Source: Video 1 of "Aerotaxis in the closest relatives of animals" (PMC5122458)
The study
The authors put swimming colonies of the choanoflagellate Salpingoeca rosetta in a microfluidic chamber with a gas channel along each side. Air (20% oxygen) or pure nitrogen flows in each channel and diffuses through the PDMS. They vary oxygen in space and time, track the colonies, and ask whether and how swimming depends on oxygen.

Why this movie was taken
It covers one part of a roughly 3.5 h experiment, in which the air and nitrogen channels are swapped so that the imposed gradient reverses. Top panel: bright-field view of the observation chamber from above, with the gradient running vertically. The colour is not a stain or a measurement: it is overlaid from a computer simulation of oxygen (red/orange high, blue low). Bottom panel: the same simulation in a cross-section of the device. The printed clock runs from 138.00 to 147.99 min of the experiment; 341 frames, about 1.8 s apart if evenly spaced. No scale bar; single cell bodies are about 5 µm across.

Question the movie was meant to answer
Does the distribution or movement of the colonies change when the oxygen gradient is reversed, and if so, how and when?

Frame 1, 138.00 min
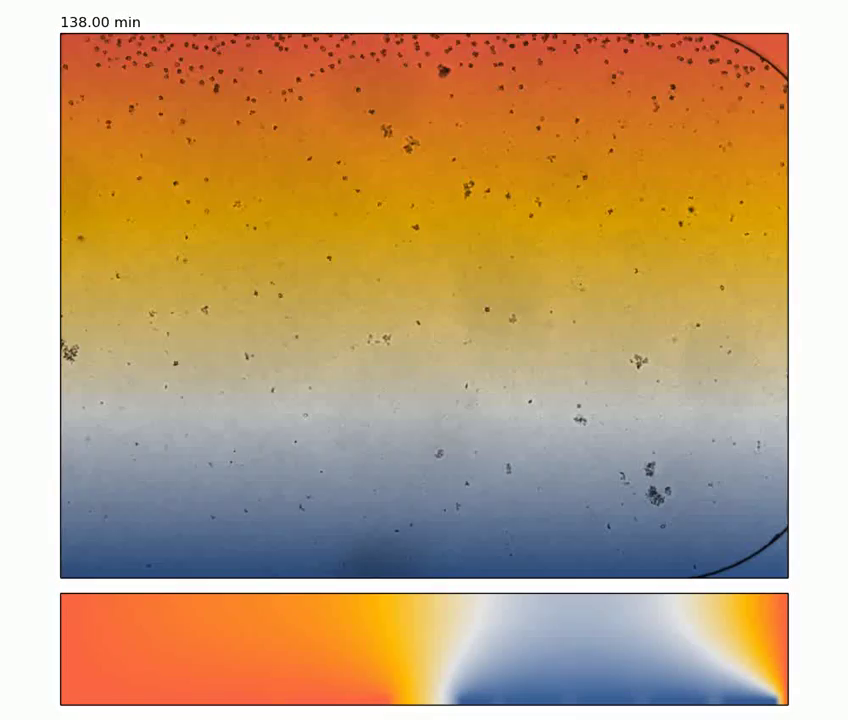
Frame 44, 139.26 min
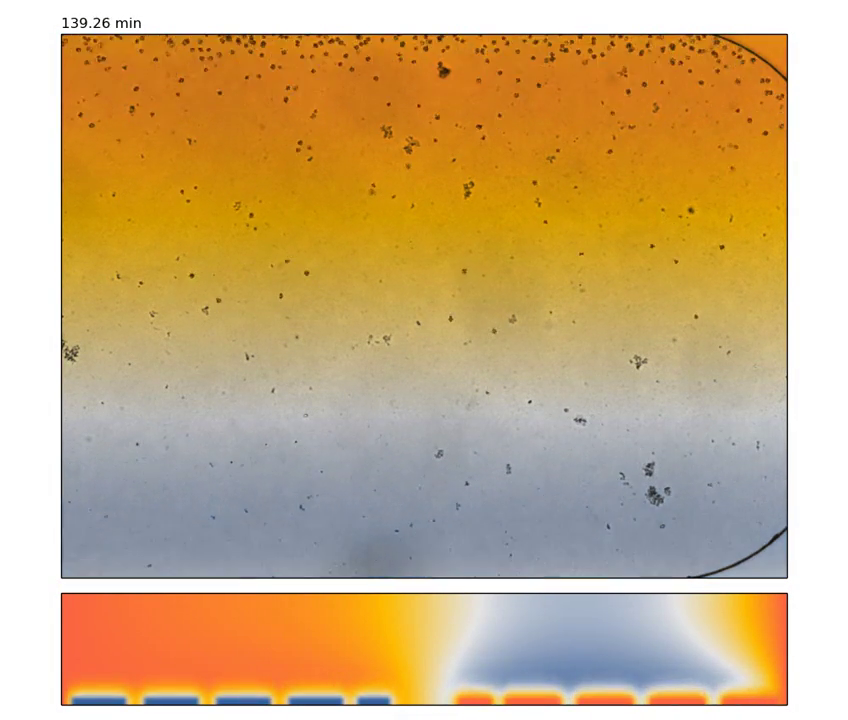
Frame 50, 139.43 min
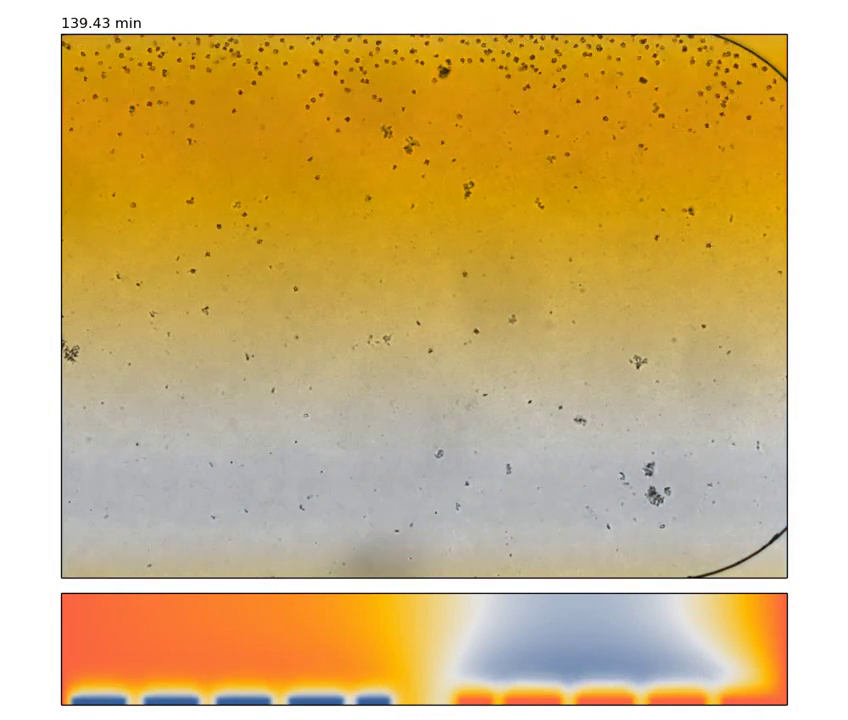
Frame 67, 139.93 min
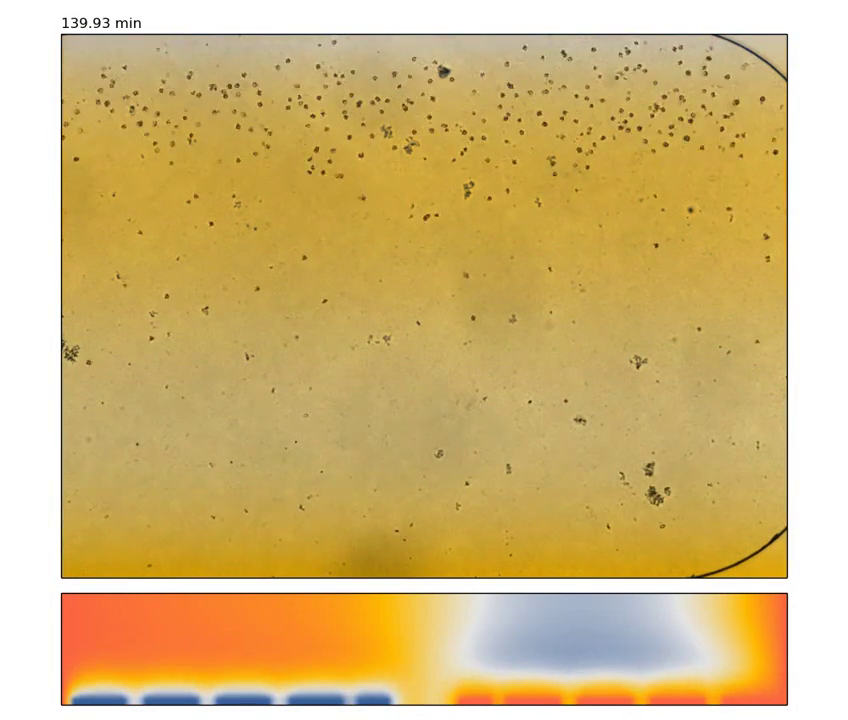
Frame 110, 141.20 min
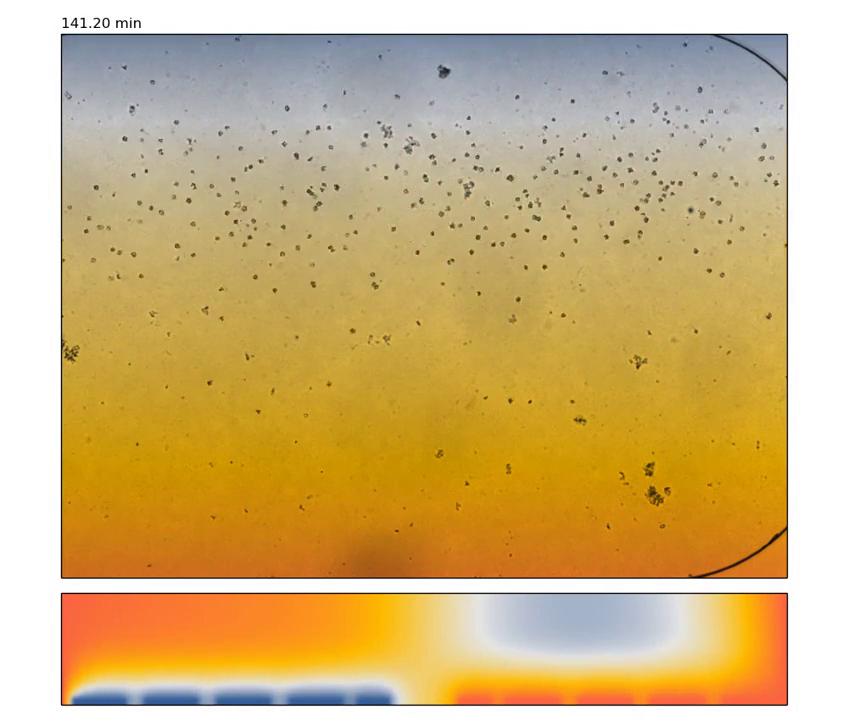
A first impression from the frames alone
The crowd leaves on a local gradient reversal while its side is still the richest overall. Frames: the wall row loosens by frames 49-50 and the strip beside the wall is sparse by frames 67-69. The simulated oxygen there first drops only relative to the zone just inside, while mid-chamber is still poorer. Inference: colonies read the local slope or the recent fall in oxygen, not absolute level or the far source, and respond within seconds to tens of seconds. Spatial and temporal sensing are not separated here, because both cues point inward together at the wall. Colonies slightly further in give the useful contrast, since oxygen falls in time for them while the slope still points to the wall.

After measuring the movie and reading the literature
Crowd leaves wall when local oxygen slope flips
When the air and nitrogen sides were swapped, crowded choanoflagellate colonies began leaving their wall about 10 seconds after the simulated oxygen slope there turned inward, while that wall was still simulated to be richer in oxygen than mid-chamber; what cue they sense is untested.

What cannot be settled comes first. Oxygen in this movie is simulated and ignores consumption; no sensor, uniform fall or swap without oxygen change exists; and the tests I could run do not separate local slope from recent fall.

The departure itself is real. Static marks stay fixed and no frames repeat. Colonies within 20 px of the oxygen-rich wall fall from about 70 to 15 by frame 68, and the number beyond 20 px rises clearly from frame 49. Of 25 wall colonies followed from frame 47, 12 were more than 30 px inside by frame 55, against 10 of 62 before the swap (p=0.005). Followed from frame 44, 6 of 18 left, not clearly more than baseline. Only 25 of 68 wall detections could be followed. A peak forms off the wall, unlike passive release.

Against the simulation, wall oxygen starts to fall at frames 37-39, the slope flips at 42, departure begins at 47-49, and the wall falls below mid-chamber at 57 and the far wall at 58. The reader's order therefore holds for the first departures. It fails for frames 57-69: when the strip is sparse, 99% of the chamber is richer than the wall.

A local cue fits better than a wall-versus-middle comparison in all three starting profiles tried, though narrowly in one (12.5 against 14.6). Video 2 shows outward drift reaching the centre last, but its sparse outermost zone does not lead.

Slope versus fall stays open. Regression favours slope at lags of 4-6 frames and the fall at 10-12 in the early window. Ahead of the crowd, colonies still drift wallward in frames 44-47, -2.04 px/frame [-3.47,-0.76], as oxygen falls. The fitted delay of 6-10 frames undercuts that contrast, and deeper colonies later drift inward before the slope reverses there. A fall-triggered model beats the slope model in two of three starting profiles.

The source paper plots this event and other reversals (Fig. 3c and supplement), the velocity peak, and models drift by the local relative slope. It does not give the fine order or a latency. Dictyostelium work has separated slope from time derivative. What remains new is a closer timing of one published event, against a simulated field.

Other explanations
1. Recent fall in oxygen as the cue. For: best fit for 2 of 3 starting profiles; regression at long lag; inward drift deeper in before slope reversal. Against: worse for 1 of 3; needs 10-12 frame delay; gives no direction by itself. ~35%, not excluded.

2. Wall compared with mid-chamber. For: close when the start profile is scaled (14.6 vs 12.5). Against: simulated reversal at 57, after 12 of 25 had left; best only at delay -4, the edge of the range tried. ~15%; revives if real oxygen runs ahead of the simulation, e.g. by consumption or clock error.

3. Comparison with far wall: RMSE 29.1; the walls cross at 58. ~5%.

4. Passive release: RMSE 25.1, peak stays at wall. <5%.

5. Flow, drift or splicing: static marks fixed, no repeats. <3%.

6. Gas swap or pressure effect: no control exists, so untested; Video 2's spread over about 16 frames is slower than a pressure step would give (inference). ~5%.

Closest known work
Nearest: PMC5122458 (source, opened in full). Same event and a local log-gradient model. Left as new: only the frame-by-frame order against the simulated field and a rough latency.

PMC5516866 (B. subtilis aerotaxis, passages opened): transient redistribution after an oxygen boundary change; bacteria, different boundary change.

PMC4272253 (Dictyostelium, passages opened): tested all sign combinations of slope and time derivative; directional sensing suppressed when attractant falls, at intermediate wave speed; crawling cells, cAMP.

PMC12423644 (passages opened): simulated bacteria perceive a shallower gradient when concentration falls; theory only.

PMC7616083 (abstract in search only): S. rosetta stochastic helical swimming, no oxygen.

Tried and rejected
- Pairwise-displacement velocity: 20-100% recovery and implausible values (-5.3, +9.2 px/frame) in the dense band; not used.
- Population model from its own steady state: baseline too broad (RMSE 38.4 at best); replaced by the observed profile plus assumed missing colonies. The assumption matters: it flips the slope/fall ranking.
- Cumulative onsets for y>=60: confounded by detection jumps at colour bands (bottom strip 2 to 17); not used.
- Resident tracks ahead of the crowd: mixed headings, too few.
- Departure test at earlier starts (frames 40, 44): no significant difference.
- Video 2 for slope/fall contrast: oxygen rises and the colour scale saturates low; no test.

